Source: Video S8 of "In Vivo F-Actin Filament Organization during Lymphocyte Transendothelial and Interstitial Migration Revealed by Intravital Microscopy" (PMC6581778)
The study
The authors use confocal intravital microscopy of the inguinal lymph node in living mice to film lymphocytes leaving the blood through high endothelial venules (HEVs) and moving in the surrounding tissue, and to follow their F-actin.

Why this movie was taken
To look at F-actin in lymphocytes outside the HEVs, in the lymph node interstitium. Lymphocytes from LifeAct-GFP mice (green; LifeAct binds F-actin) were injected intravenously into a wild-type mouse. Blue/indigo is Alexa Fluor-647 anti-PECAM-1 antibody, which outlines the HEV endothelium. The white arrow marks a lymphocyte in the interstitium. Magenta/pink cells are also visible; the caption does not explain them (in other movies of this paper magenta is CellTracker Orange, in some marking inhibitor-treated cells; unsure here). Single panel. One frame per 30 s; the printed clock runs from 0 to about 40 min, although the caption states 10 min. Scale bar 20 µm.

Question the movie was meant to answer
How is F-actin distributed in a lymphocyte in the lymph node tissue over time, and how does this relate to the cell's shape and direction of movement?

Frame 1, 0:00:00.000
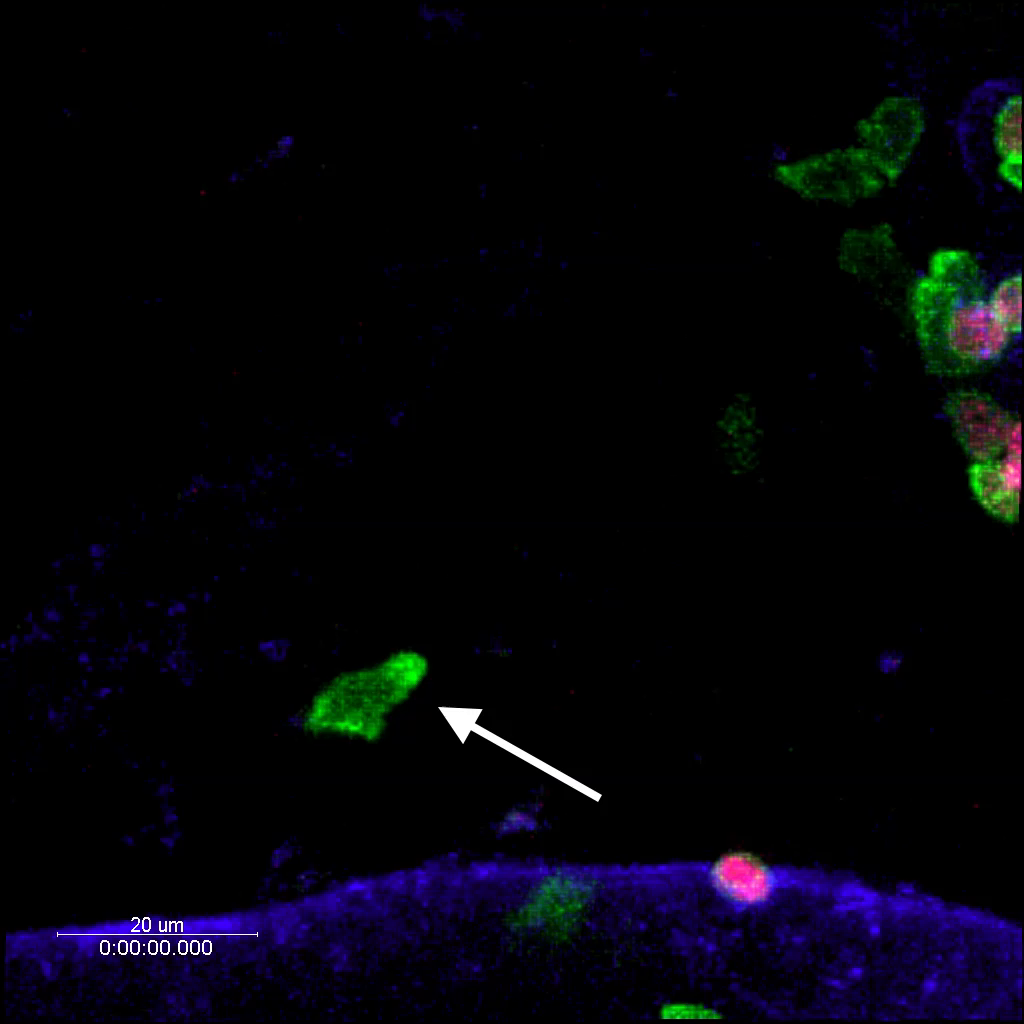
Lymphocytes enter a lymph node by crossing the wall of high endothelial venules, then crawl through tissue packed with host lymphocytes and stromal fibres. From other work, they do this in an amoeboid way: actin polymerises at the front to push out protrusions, while cortical actomyosin contracts toward the rear, often forming a tail-like uropod. Only the transferred cells carry LifeAct-GFP, so the dark interstitium here is probably crowded with unlabelled cells. The movie asks where F-actin concentrates as a lymphocyte changes shape and direction.

The arrowed lymphocyte is already outside the vessel, about 15 µm from the PECAM-1-outlined venule wall, and it is polarised: stretched to roughly 14 µm, with a broad end and a narrow end. LifeAct is enriched in the narrow tip and along the edge of the broad end, and weaker in the body between, where the nucleus probably sits. Either end could be the front, so its movement must decide whether the narrow tip is a leading pseudopod or a uropod.

By contrast, a cell carrying the unexplained second label is compact and round at the venule wall. A thin, even LifeAct ring surrounds its label-filled interior, so it is also a transferred lymphocyte, one whose cortical F-actin is not polarised. Other LifeAct cells, some elongated and some also second-labelled, gather near a second PECAM-1-positive structure, probably another vessel. Faint ones may lie partly outside the focal plane.

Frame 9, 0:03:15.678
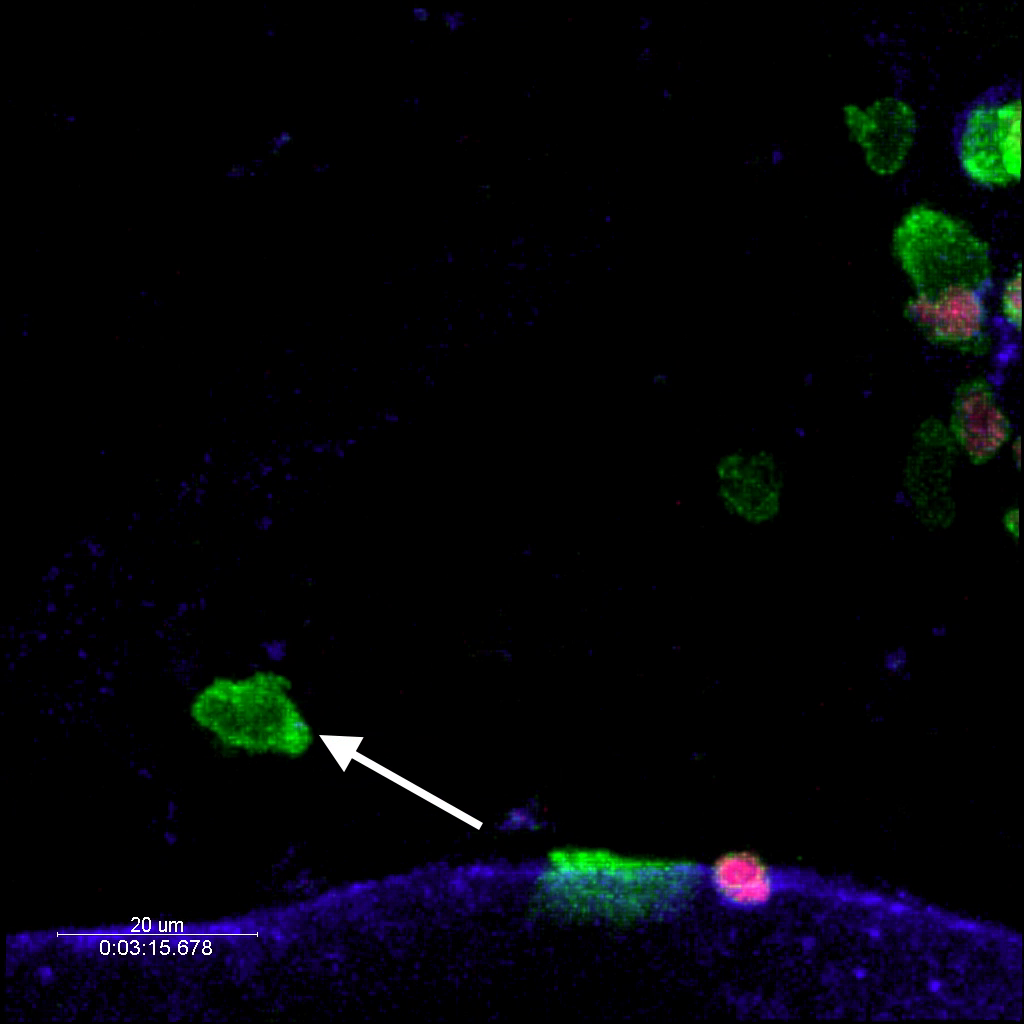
The arrowed lymphocyte crawls with its broad end forward, so the narrow LifeAct-rich tip is the rear, probably a uropod. Its centre advances about 11 µm, roughly 3-4 µm/min, slower than the 9 µm/min measured elsewhere for T cells in lymph node tissue and nearer the 5 µm/min of B cells [PMC9715433]; the lymphocyte type is not marked here, and the turn may also slow it. It first stretches behind a small leading lobe; the front then swings to a new heading and swells, while the rear is drawn in as a short, intense LifeAct patch. That fits actomyosin contraction squeezing the cell body forward, though myosin is not labelled. The patch then weakens, leaving a shorter cell with a thin F-actin rim, a dim interior (probably the nucleus) and a small tail.

Meanwhile, a dim LifeAct body on the vessel side enlarges, moves up to the PECAM-1 wall and flattens there, with a bright F-actin band along the wall's edge while its dimmer part stays on the vessel side. This fits a lymphocyte spreading against the wall, though a cell rising into focus could look similar; crossing is not shown. The neighbouring second-label cell stays compact and in place.

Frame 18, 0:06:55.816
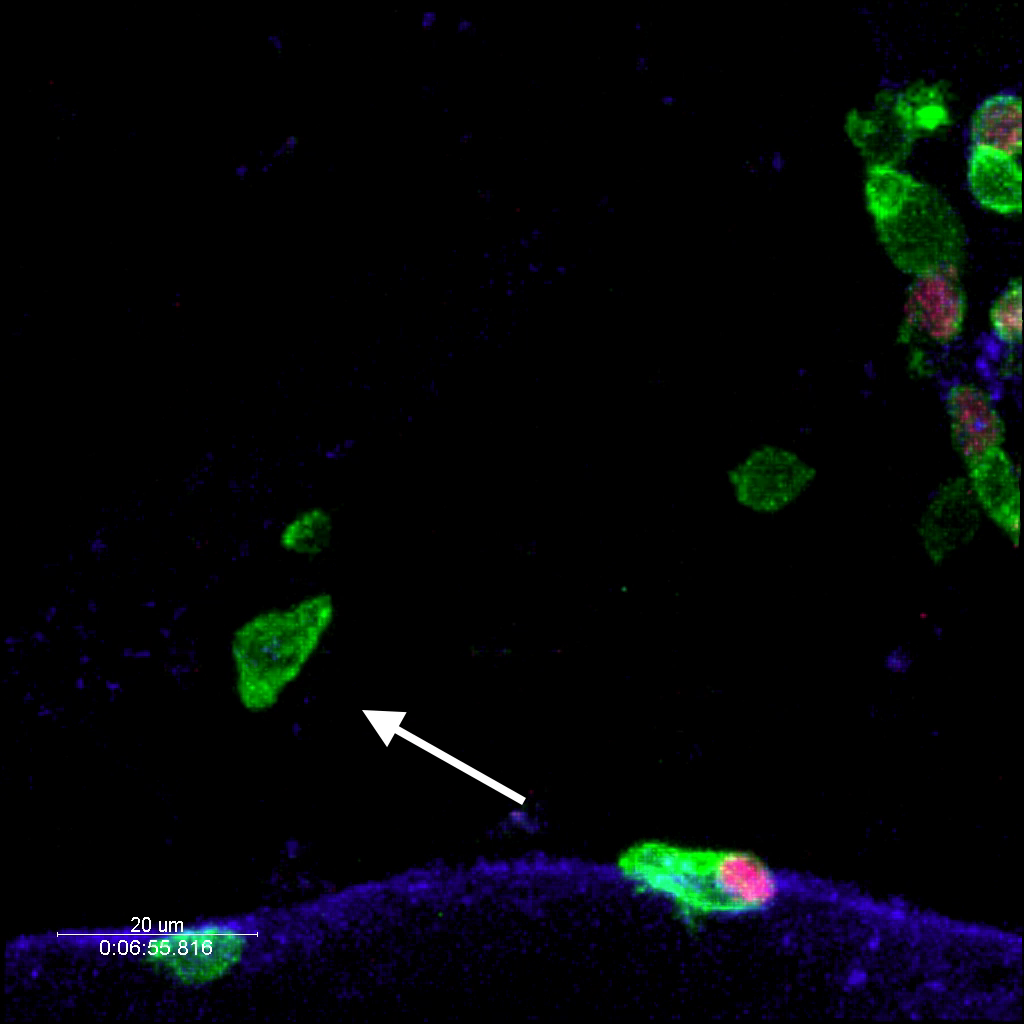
The arrowed lymphocyte turns by building a new front, then bringing its body after it. A LifeAct-rich point grows from one corner by 4:29 and lengthens into a narrow pseudopod by 5:42, probably driven by local actin polymerisation. The tip then stalls, and by 6:55 the pseudopod has thickened into a taper as the broad rear draws in. The cell's centre moves only about 6 µm, under 2 µm/min, so turning costs it speed. Here the narrow end leads, so neither shape nor F-actin enrichment alone identifies the front. The small LifeAct body now ahead could be another cell entering focus or an out-of-plane extension.

At the PECAM-1 wall, the bright LifeAct cell draws up its trailing edge and shifts along the wall until it overlaps the cell with the second label, so it is moving, not just spreading in place. Another LifeAct cell appears on the vessel side and reaches the wall, perhaps crawling on endothelium; crossing is not seen.

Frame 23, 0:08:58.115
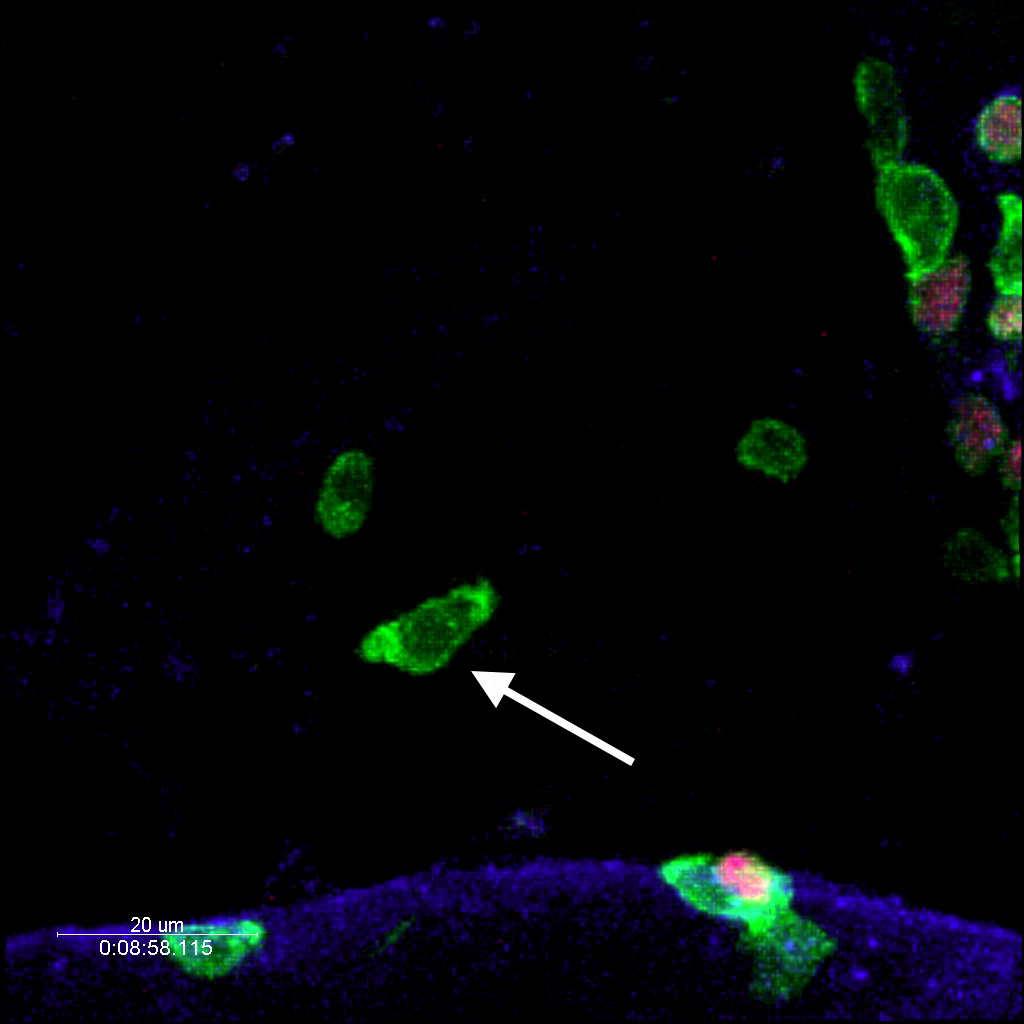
The arrowed lymphocyte resolves its turn by choosing between two fronts, then accelerates. By 7:44 it is forked: the earlier pseudopod has become a blunt lobe, and a second lobe has formed beside it across a deep notch. By 8:33 the older lobe is withdrawn and the body has followed the newer one, so the earlier taper did not commit the cell to its heading. The lobes may have straddled an unlabelled cell or fibre, with the winner stabilised by stronger actin polymerisation; neither is shown here.

The single-fronted cell then stretches, with LifeAct at both the leading tip and a knobbed rear, probably a uropod, around a dim, likely nuclear, middle. It covers about 15 µm, averaging 7 µm/min and fastest at the end, though repeated images make step speeds approximate.

The small body nearby is a separate lymphocyte: it enlarges and moves off independently. At the PECAM-1 wall, a dimmer LifeAct body grows on the vessel side beneath the bright cell, either its extension or a newly arriving cell.

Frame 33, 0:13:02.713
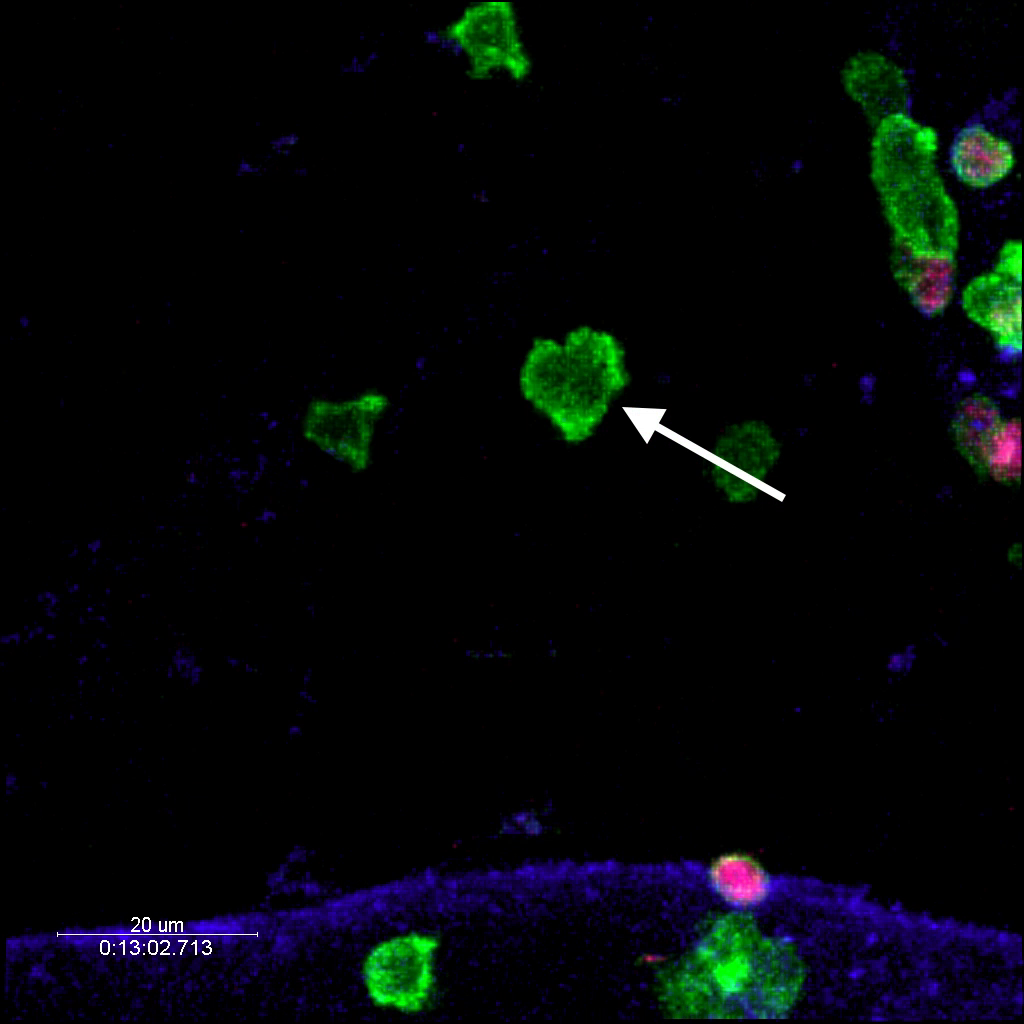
The arrowed lymphocyte now keeps one heading away from the venule, covering about 28 µm (7 µm/min) in surges and pauses. By 9:47 a broad front leads and a narrow, LifeAct-rich tail trails, confirming the uropod. The rear draws in to a bright cap by 11:00 while a small front lobe emerges; the cell then stretches with a slight waist, perhaps squeezing through a gap. Persistent rear F-actin fits actomyosin contraction pushing the cell body forward. By 13:02 the front has split into two lobes over a pointed, LifeAct-rich rear and the advance slows, as at the earlier fork, so the cell may again be testing paths.

At the PECAM-1 wall, the bright LifeAct cell lets go of the wall: by 12:13 all of it lies on the vessel side, and it spreads around a central F-actin focus, leaving the second-label cell in place. The dimmer body was thus probably its extension, and close contact with the wall did not commit this cell to crossing. Another LifeAct cell shifts about 18 µm along the vessel side, slow enough to suggest adhesive crawling.

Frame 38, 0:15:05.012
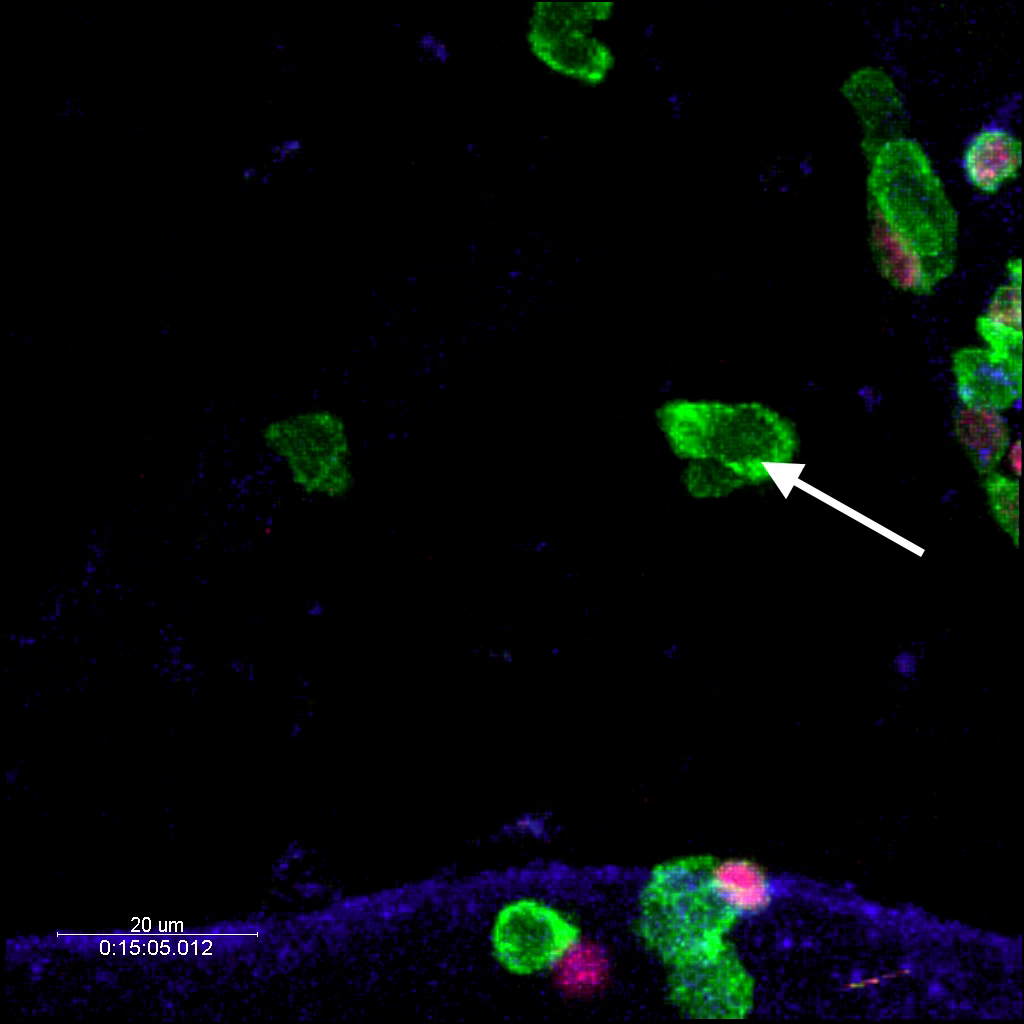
The arrowed lymphocyte resolves its second fork by turning sharply to one side, toward the other vessel, instead of continuing away from the venule. Its body extends from the side of one lobe and stretches to about 13 µm by 13:27. By 14:16 the front has swollen into a rounded body with a thin rim, while the old broad side has narrowed into an intensely LifeAct-positive tail. By 15:05 the tail is a short, bright cap behind a dim, probably nuclear, region. As before, this fits rear contraction driving the body forward. The cell covers about 16 µm (8 µm/min), so this turn costs it little speed. It then overlaps a dimmer lymphocyte, passing it or touching it at another depth.

On the vessel side, a round LifeAct cell moves about 13 µm and now lies beside a newly visible second-label cell. The bright LifeAct cell reaches the PECAM-1 wall again as two lobes joined at an F-actin-rich waist, or as two touching cells; crossing remains unproven.

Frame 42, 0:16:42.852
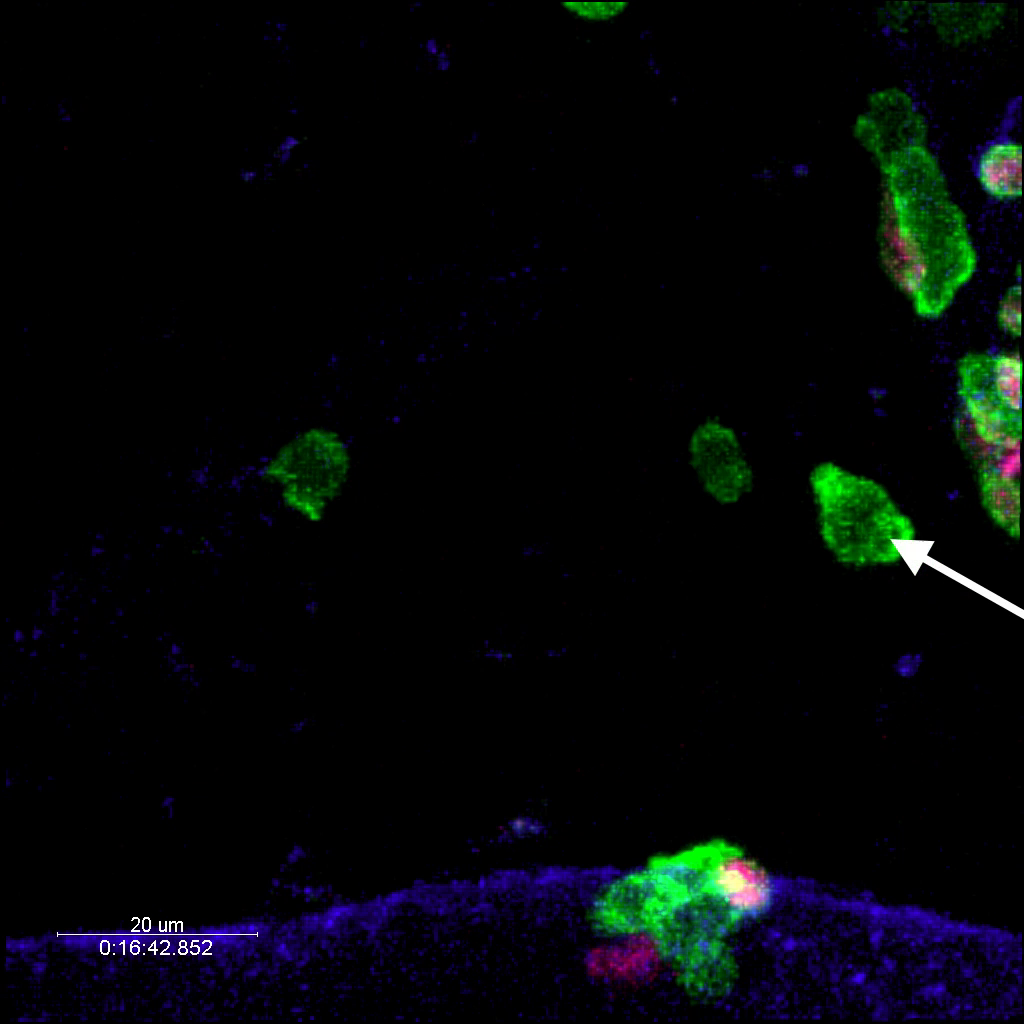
The arrowed lymphocyte now steers without stopping, bending its path back toward the venule while covering about 15 µm (9 µm/min), nearly as fast as its run away from the venule between about 8:00 and 10:00. By 15:53 it is a wedge, with a pointed, LifeAct-rich rear and a broad, two-cornered front. By 16:42 the body has followed the corner nearer the venule and the other is absorbed, leaving a compact teardrop with its tail still bright and F-actin along the leading side. Selecting one side of a broad front, probably by local actin polymerisation, seems to redirect it faster than the earlier forks, while the persistent rear F-actin again fits contraction.

The dimmer lymphocyte stays nearly in place after being passed, so the overlap was two separate cells, with no lasting attachment.

On the vessel side, the round LifeAct cell moves about 10 µm and joins the cluster. There, an intense LifeAct edge bulges about 3 µm past the PECAM-1 line, perhaps a protrusion entering the wall, although overlapping depths leave crossing unproven.

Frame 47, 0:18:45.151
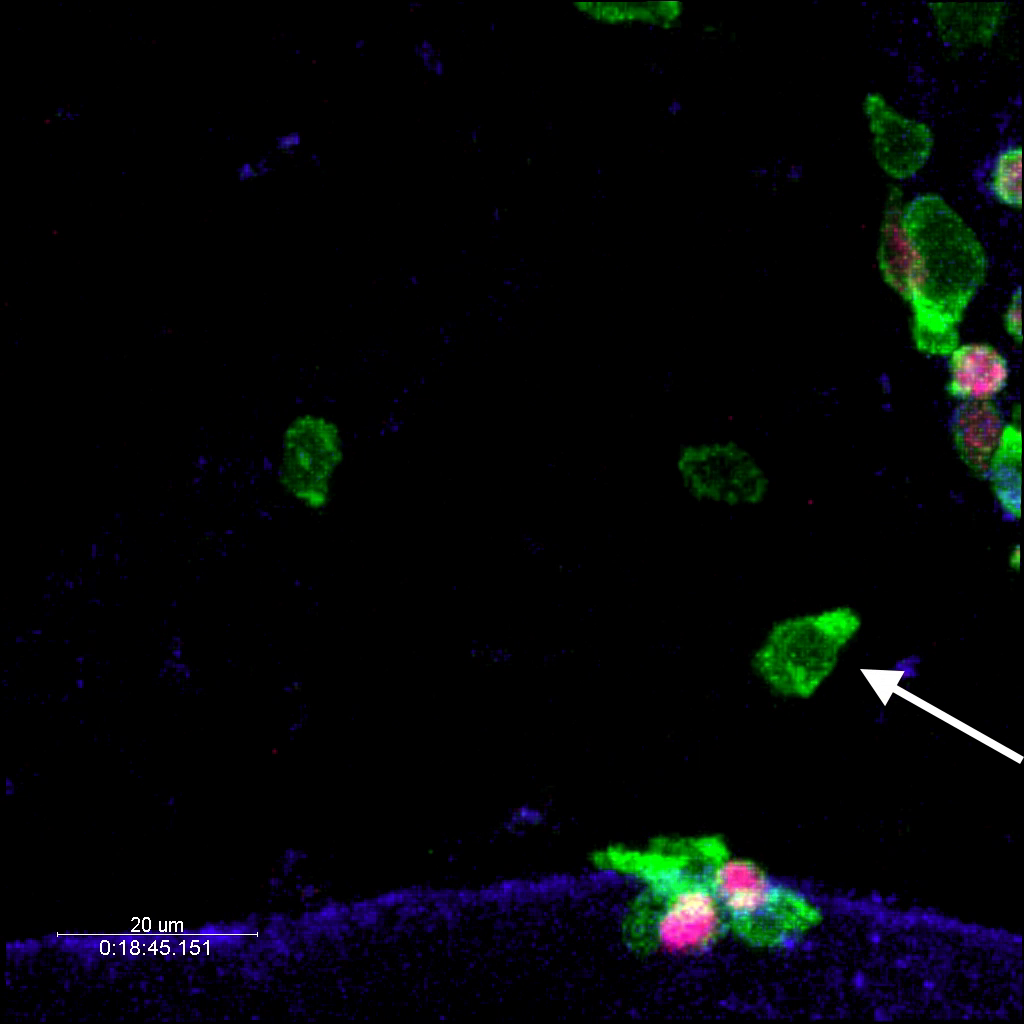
The arrowed lymphocyte crawls back toward the venule, covering about 15 µm (7-8 µm/min), and builds its front before repositioning its rear. By 17:31 LifeAct concentrates in a lobe at one front corner, away from the corner that was bright earlier, and the cell then takes that side. By 17:56 it is stretched to about 14 µm with F-actin at both ends around a dim, probably nuclear, middle. By 18:45 the body is gathered behind a broad front, leaving a narrow, intensely LifeAct-positive uropod. So frontal F-actin probably marks a new push, while rear F-actin fits contraction.

At the PECAM-1 wall, LifeAct-rich protrusions reach about 6 µm into the tissue by 17:56, then give way to a flattened body along the outer side of the wall. This is the strongest sign of crossing so far, though overlapping depths and cells prevent proof. A second-label cell on the vessel side moves about 7 µm toward this site and rounds up, but stays inside.

